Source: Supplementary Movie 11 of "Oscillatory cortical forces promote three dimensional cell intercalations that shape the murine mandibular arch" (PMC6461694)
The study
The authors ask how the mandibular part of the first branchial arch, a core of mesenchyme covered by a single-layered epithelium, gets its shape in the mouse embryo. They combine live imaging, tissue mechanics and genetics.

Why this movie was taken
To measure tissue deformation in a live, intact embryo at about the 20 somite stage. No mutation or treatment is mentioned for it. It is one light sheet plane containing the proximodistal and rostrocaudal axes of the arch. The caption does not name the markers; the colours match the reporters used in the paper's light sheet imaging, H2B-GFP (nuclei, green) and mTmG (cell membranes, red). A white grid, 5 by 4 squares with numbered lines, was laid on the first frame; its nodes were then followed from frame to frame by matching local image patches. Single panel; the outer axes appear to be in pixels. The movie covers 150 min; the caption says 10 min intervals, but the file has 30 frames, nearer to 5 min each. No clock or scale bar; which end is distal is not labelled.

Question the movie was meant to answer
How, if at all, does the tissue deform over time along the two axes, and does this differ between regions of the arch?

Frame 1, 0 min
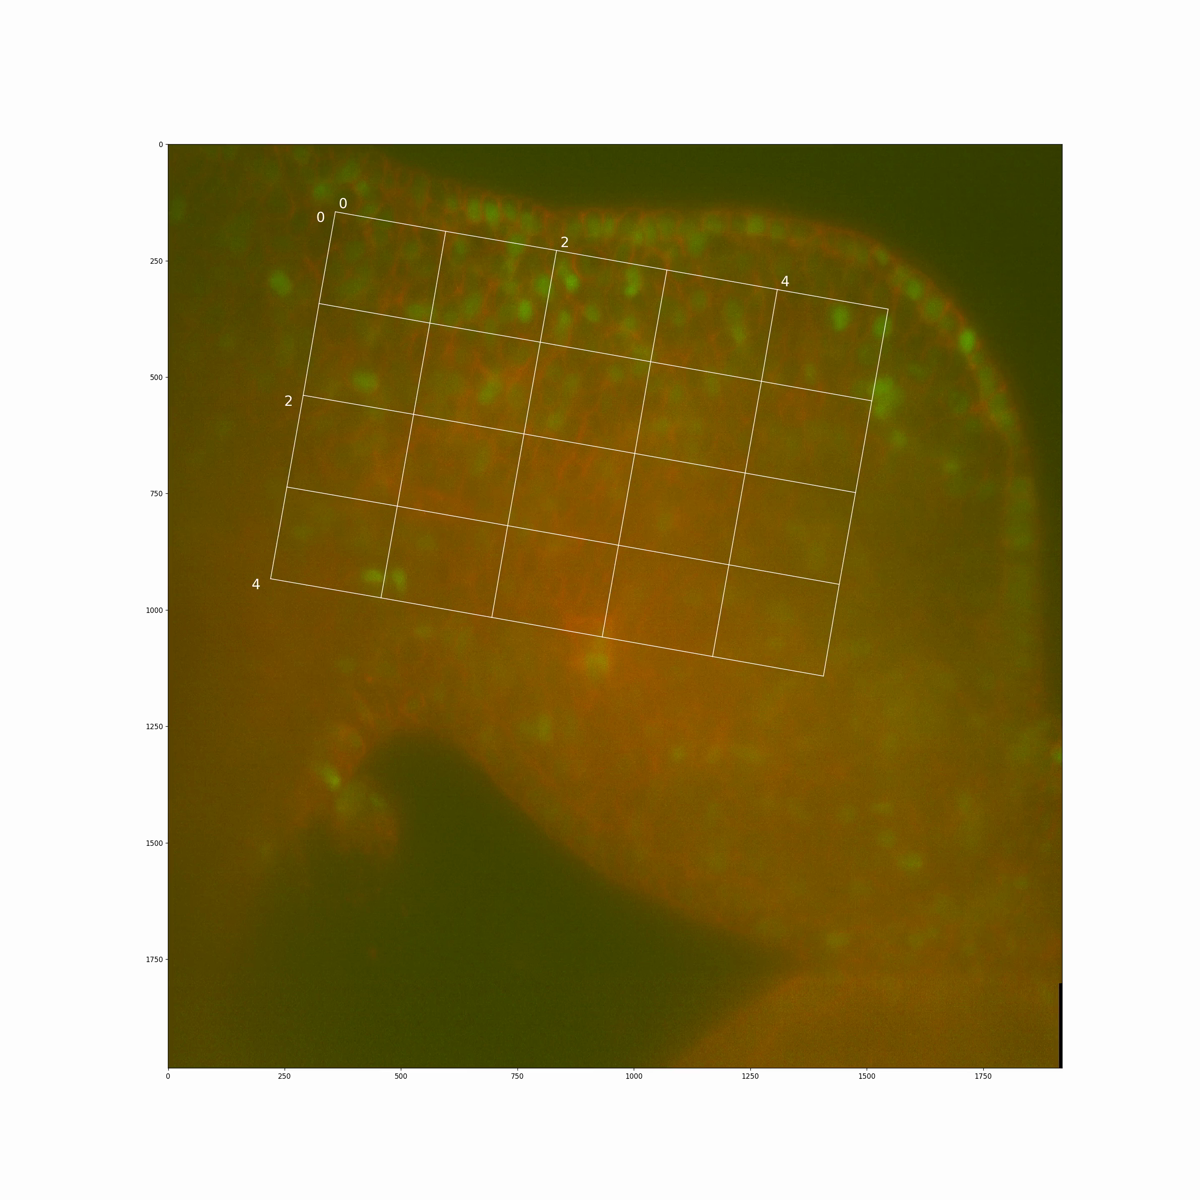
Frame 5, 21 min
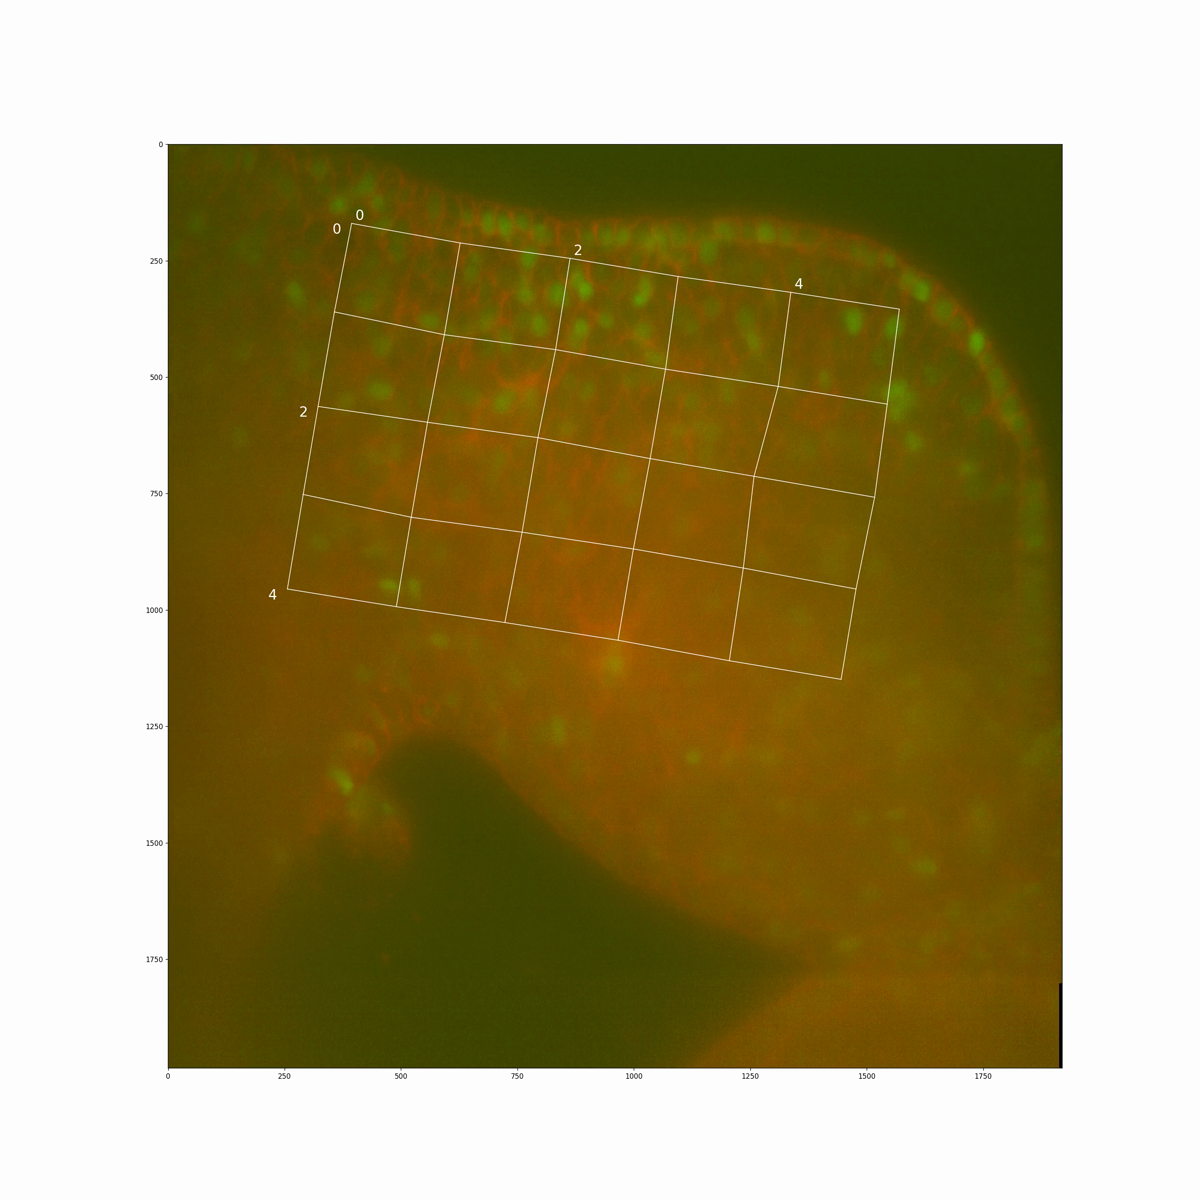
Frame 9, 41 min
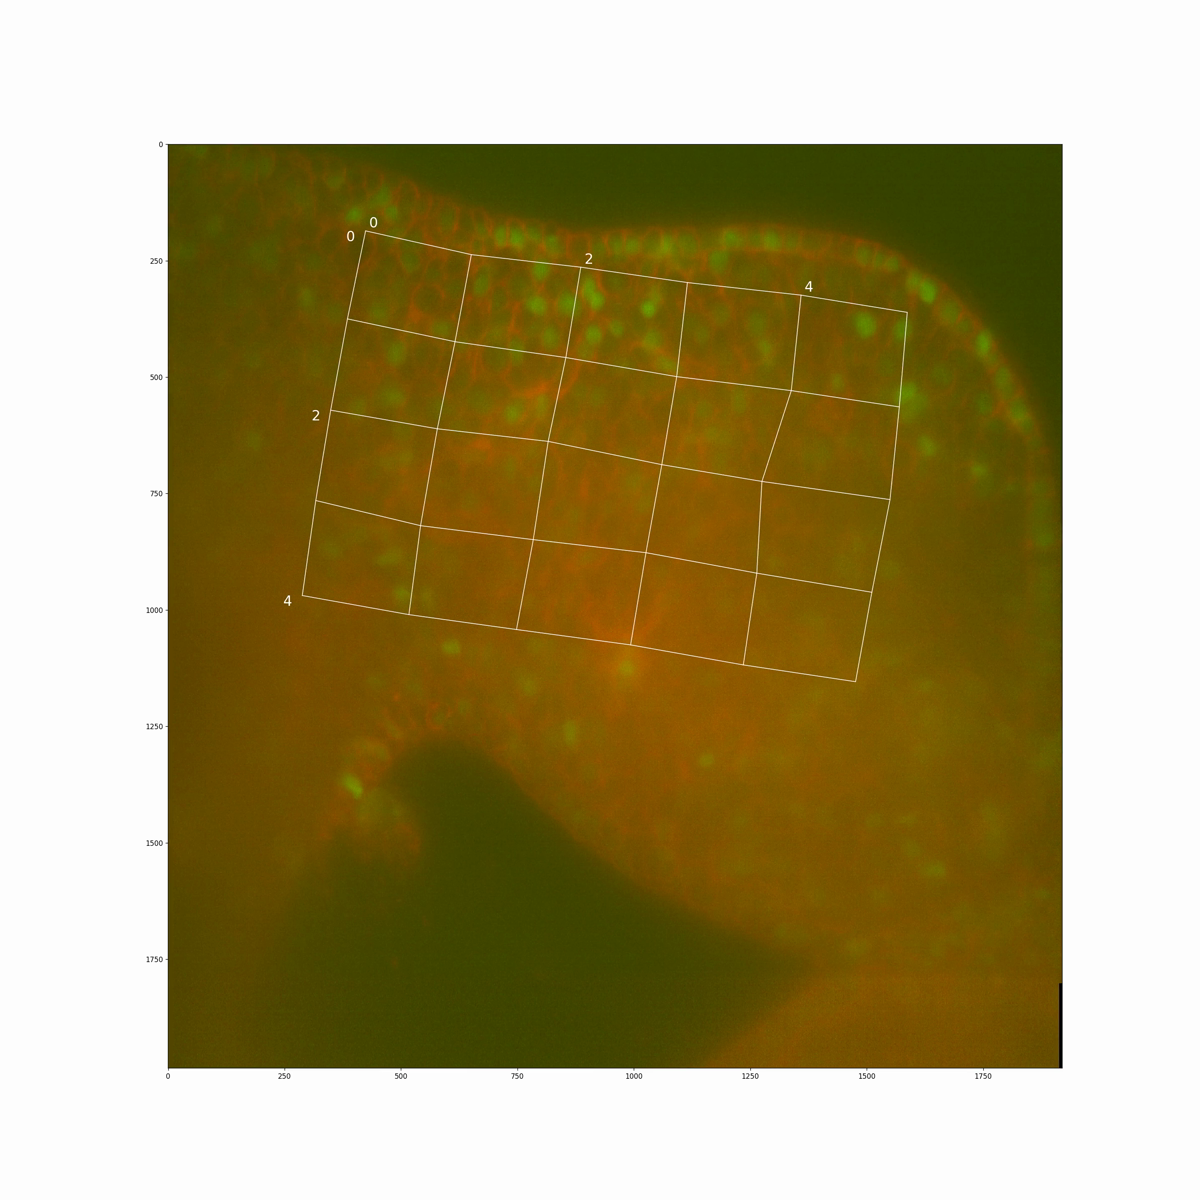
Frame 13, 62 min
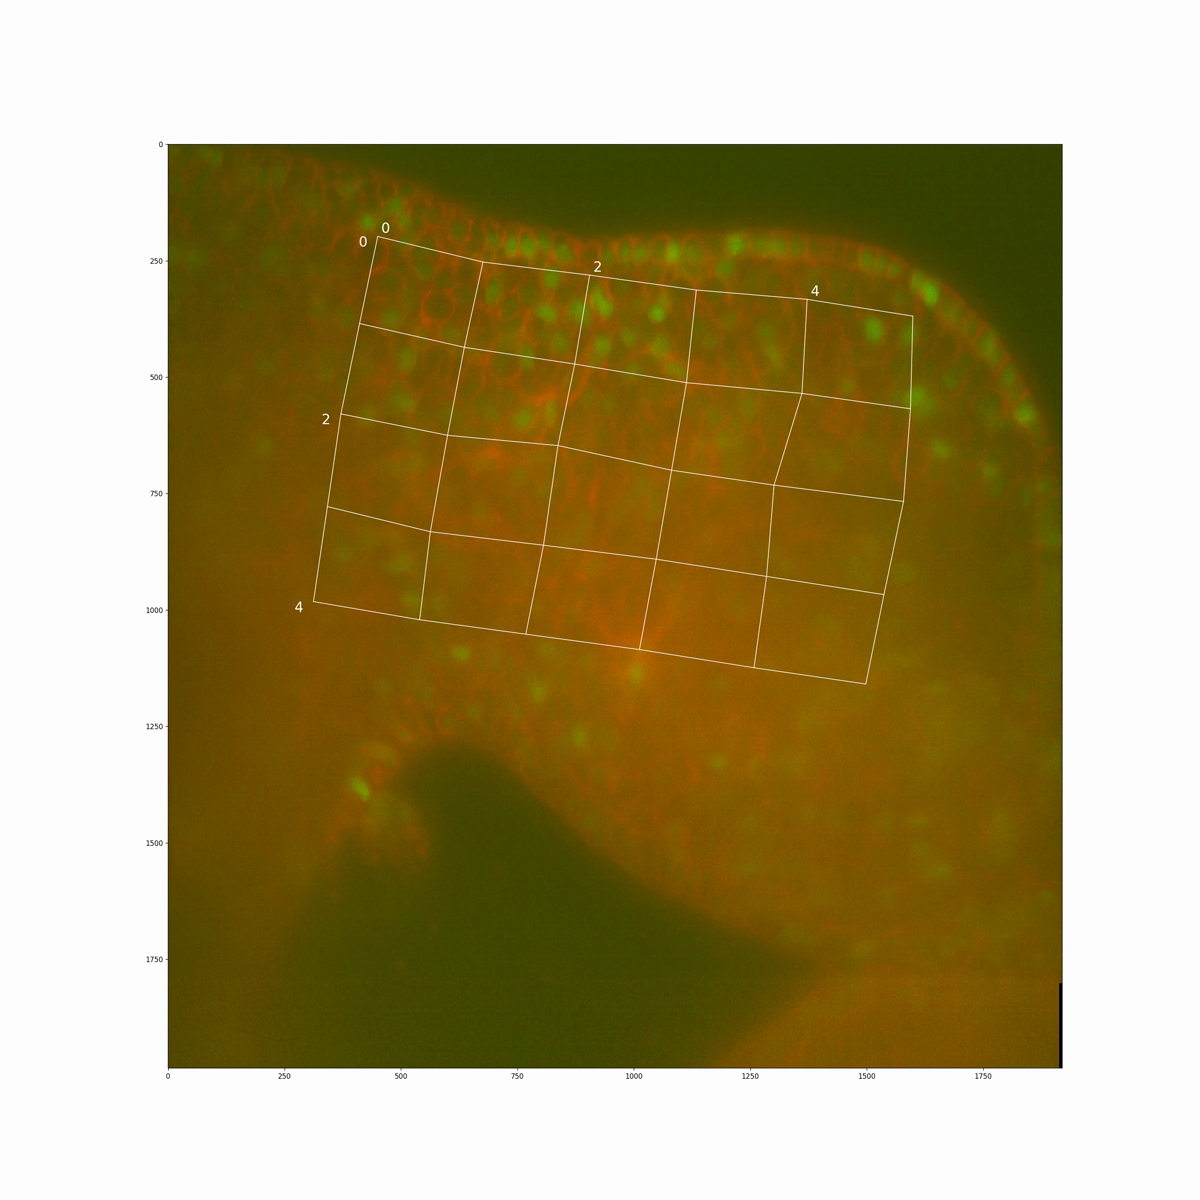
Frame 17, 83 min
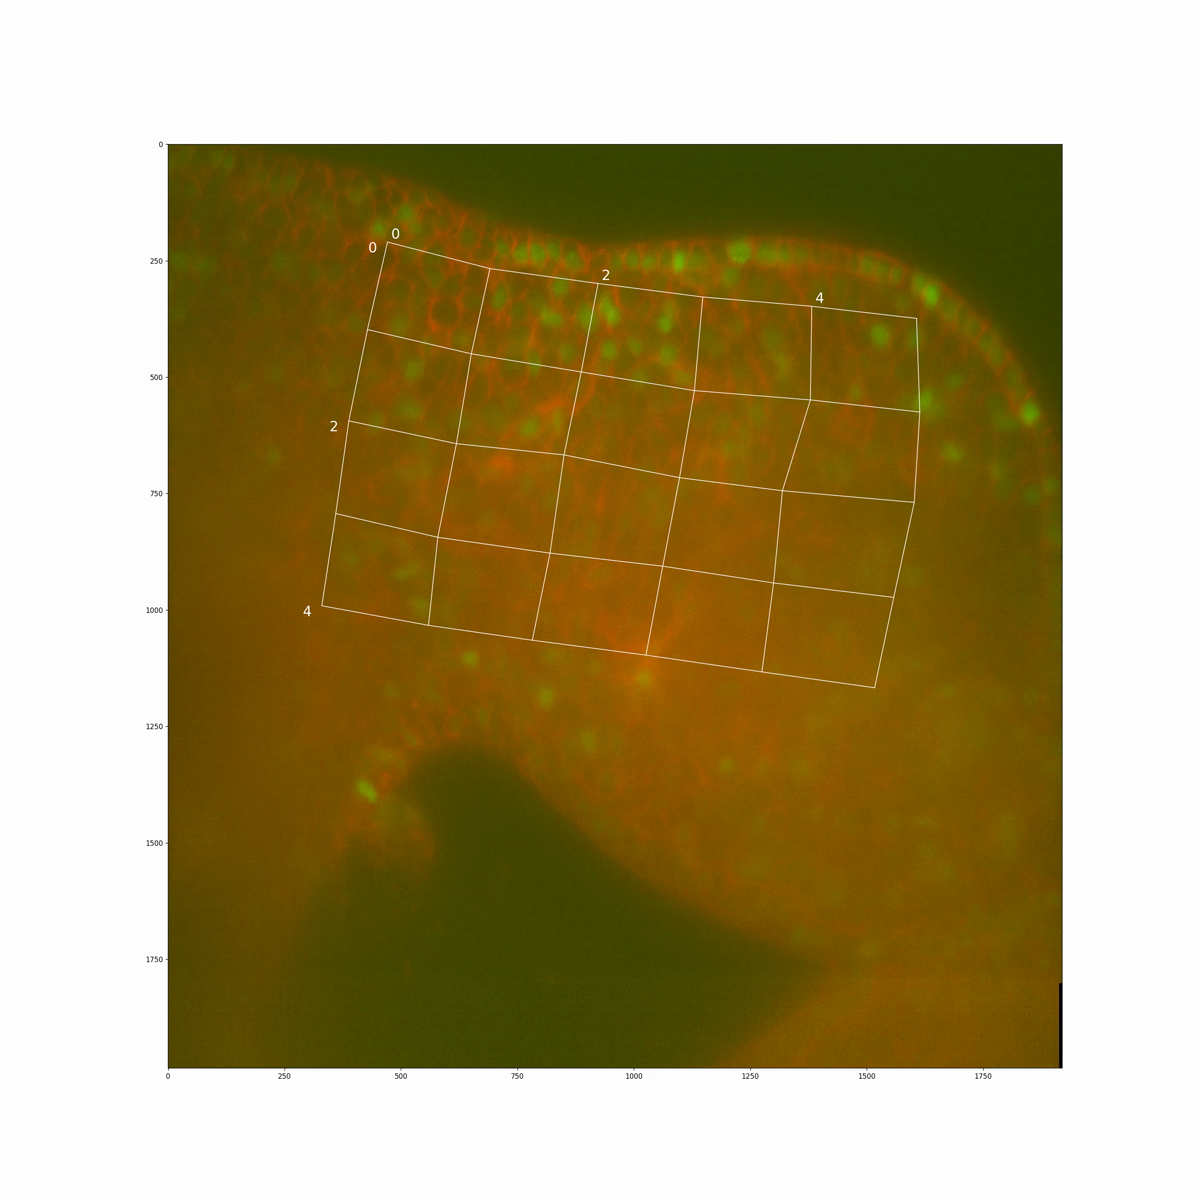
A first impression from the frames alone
The superficial layer seems to converge on a point near the middle of the arch, rather than simply lagging distally. Seen: distal epithelial nuclei travel less than the mesenchyme beneath them, while proximal epithelial nuclei travel slightly farther than theirs. The superficial grid squares agree. The distal rostrocaudal edges of this row rotate one way (the distalmost by roughly 15 degrees by eye, far more than the 1.4 degree overall tilt), while a line near the proximal-middle region leans slightly the other way. Two bright distal mesenchymal nuclei, followed without the grid, also come closer and change their relative angle. Inference: relative to deeper tissue, both ends of the surface layer move toward a neutral point close to the shallow waist. That is the pattern expected if the surface contracts or buckles about a centre. One-sided drag at the tip would not bring the proximal side inward. The notes report the lag but not this opposite-signed pattern.

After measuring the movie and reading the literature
The jaw bud bends inward at its waist
In one mouse embryo's early jaw bud, the skin and the tissue just beneath it move towards the forming waist from both sides relative to deeper tissue, mostly as part of a bend of the upper side; whether the skin actively contracts was not tested.

The mandibular arch turns from a rod into a waisted shape, and this movie was used to measure how its tissue strains. The first reader saw the surface layer closing in on a point near the waist from both sides.

Two tests that the proposed cause needs could not be run: tracking in the original 3D stacks and cutting the epithelium. So contraction is untested, and everything below concerns one plane of one embryo.

The pattern itself is seen. Against mesenchyme 75-220 px deep, 21 of 21 proximal epithelial features lead, 12 at the waist split 7 to 5, and 28 of 28 further distal lag. Medians run from +10.8 to -33.8 px. The grid agrees, with one sign change and a distalmost edge turning 18.7 degrees. One supporting detail fails: the bright distal pair rotates but does not approach (96.2 to 95.5 px).

Most of this looks like a bend. Proximal and distal tissue rotate in opposite directions about a nearly still waist. Shortening fades with depth from -9.5% at the surface to zero at 75-130 px and +2.8% below. Shallow mesenchyme already shows both signs: 18 of 24 features lead proximally and 8 of 8 lag distally. Mesenchymal motion extrapolated outward predicts 34.5 px distally against 28.1 seen.

Not all of it fits. A remainder points to the waist from both sides, +6.7 px proximally and -6.2 distally, the latter barely excluding zero. It could be extra epithelial shortening or a bend that is not linear in depth. Mesenchyme alone shows distal shear as well as rotation, and the distal and proximal parts develop at different times. Over half of the starting nuclei cannot be followed to the end, equally in both layers, so out-of-plane motion remains a rival.

Movie 12, the only other testable movie, repeats the opposite rotations and stronger surface compression (-6.4% against -3.5%). It shows no lengthening at depth, narrows as much proximally as at the waist, and is a projection.

The paper has the core. Fig. 2i plots clockwise and counter-clockwise rotation and explains them by midportion convergence and distal expansion; its top grid row is negative at 5 of 5 positions, although the text reports elongation. PMC7327709, the nearest other paper opened, measures stiffness rather than strain. Left as new is the epithelial shortening and its depth gradient, beside the paper's report that middle epithelial exchanges lengthen this axis. That is a modest extension of a described movement, not evidence that the surface pulls.

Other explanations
1. Extra shortening or contraction of the epithelium itself, beyond the bend (about 20%). For: remainder of both signs in the extrapolation test, near zero at the waist; epithelium is the most shortened layer. Against: distal and mid-distal remainders are small with intervals ending near zero; a nonlinear bend could leave the same; the paper's middle T1 exchanges lengthen this axis. Active force untested.
2. Out-of-plane motion through a curved surface (about 15% as main cause). For: over half of nuclei not traceable to the end; some epithelial nuclei enter or leave; proximal surface looks more en face late, when the proximal lead appears. Against: epithelial survival (10/22) is no worse than mesenchymal (27/66); well-matched nuclei carry the signs (4 proximal epithelial +7 to +11; 4 distal epithelial -36 to -40); Movie 12 agrees in sign.
3. One-sided drag of the tip by agarose (about 4%). Against: 21 of 21 proximal features lead. Agarose slows shape change (Supp. Fig. 2E), so a partial role is open.
4. Grid-tracking error (under 1%): grid-free tracks agree.
5. Rigid motion or tilt alone: excluded, since one affine map cannot reverse rotation along the arch.

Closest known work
PMC6461694, the source, opened: same opposite rotations and a plotted negative top row. Left as new: epithelial tracks showing 8-10% proximodistal shortening, strain grading to zero inside the mesenchyme, and the split between bend and epithelial remainder, all in one plane of one embryo. PMC7327709, nearest other paper opened: middle/distal stiffness differences and anisotropy in the same arch, with a suggestion that restraint curves the arches to the midline; no live strain or layer comparison in the passages read. PMC8481280 (abstract only): strain maps of zebrafish convergent extension. PMC5379028 (abstract only): review of epithelial bending. Six searches found no report of rostral-surface shortening about the arch waist; they match open titles and abstracts only.

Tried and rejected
First tracking run gave no output; redone as a check. Grid artefact rejected by grid-free tracks. My earlier view that there is no slip between layers was tested and only partly held: distal motion is mostly predicted from mesenchyme, but a remainder survives, clearest proximally. My view that epithelium turns over more than mesenchyme was also tested and did not hold (10/22 against 27/66 survive). The approaching pair of distal nuclei was rejected. The surface mask is unreliable at far upper left and right edge; the proximal 300-500 fit includes some affected tracks. Movie 12 margins were drawn by eye.

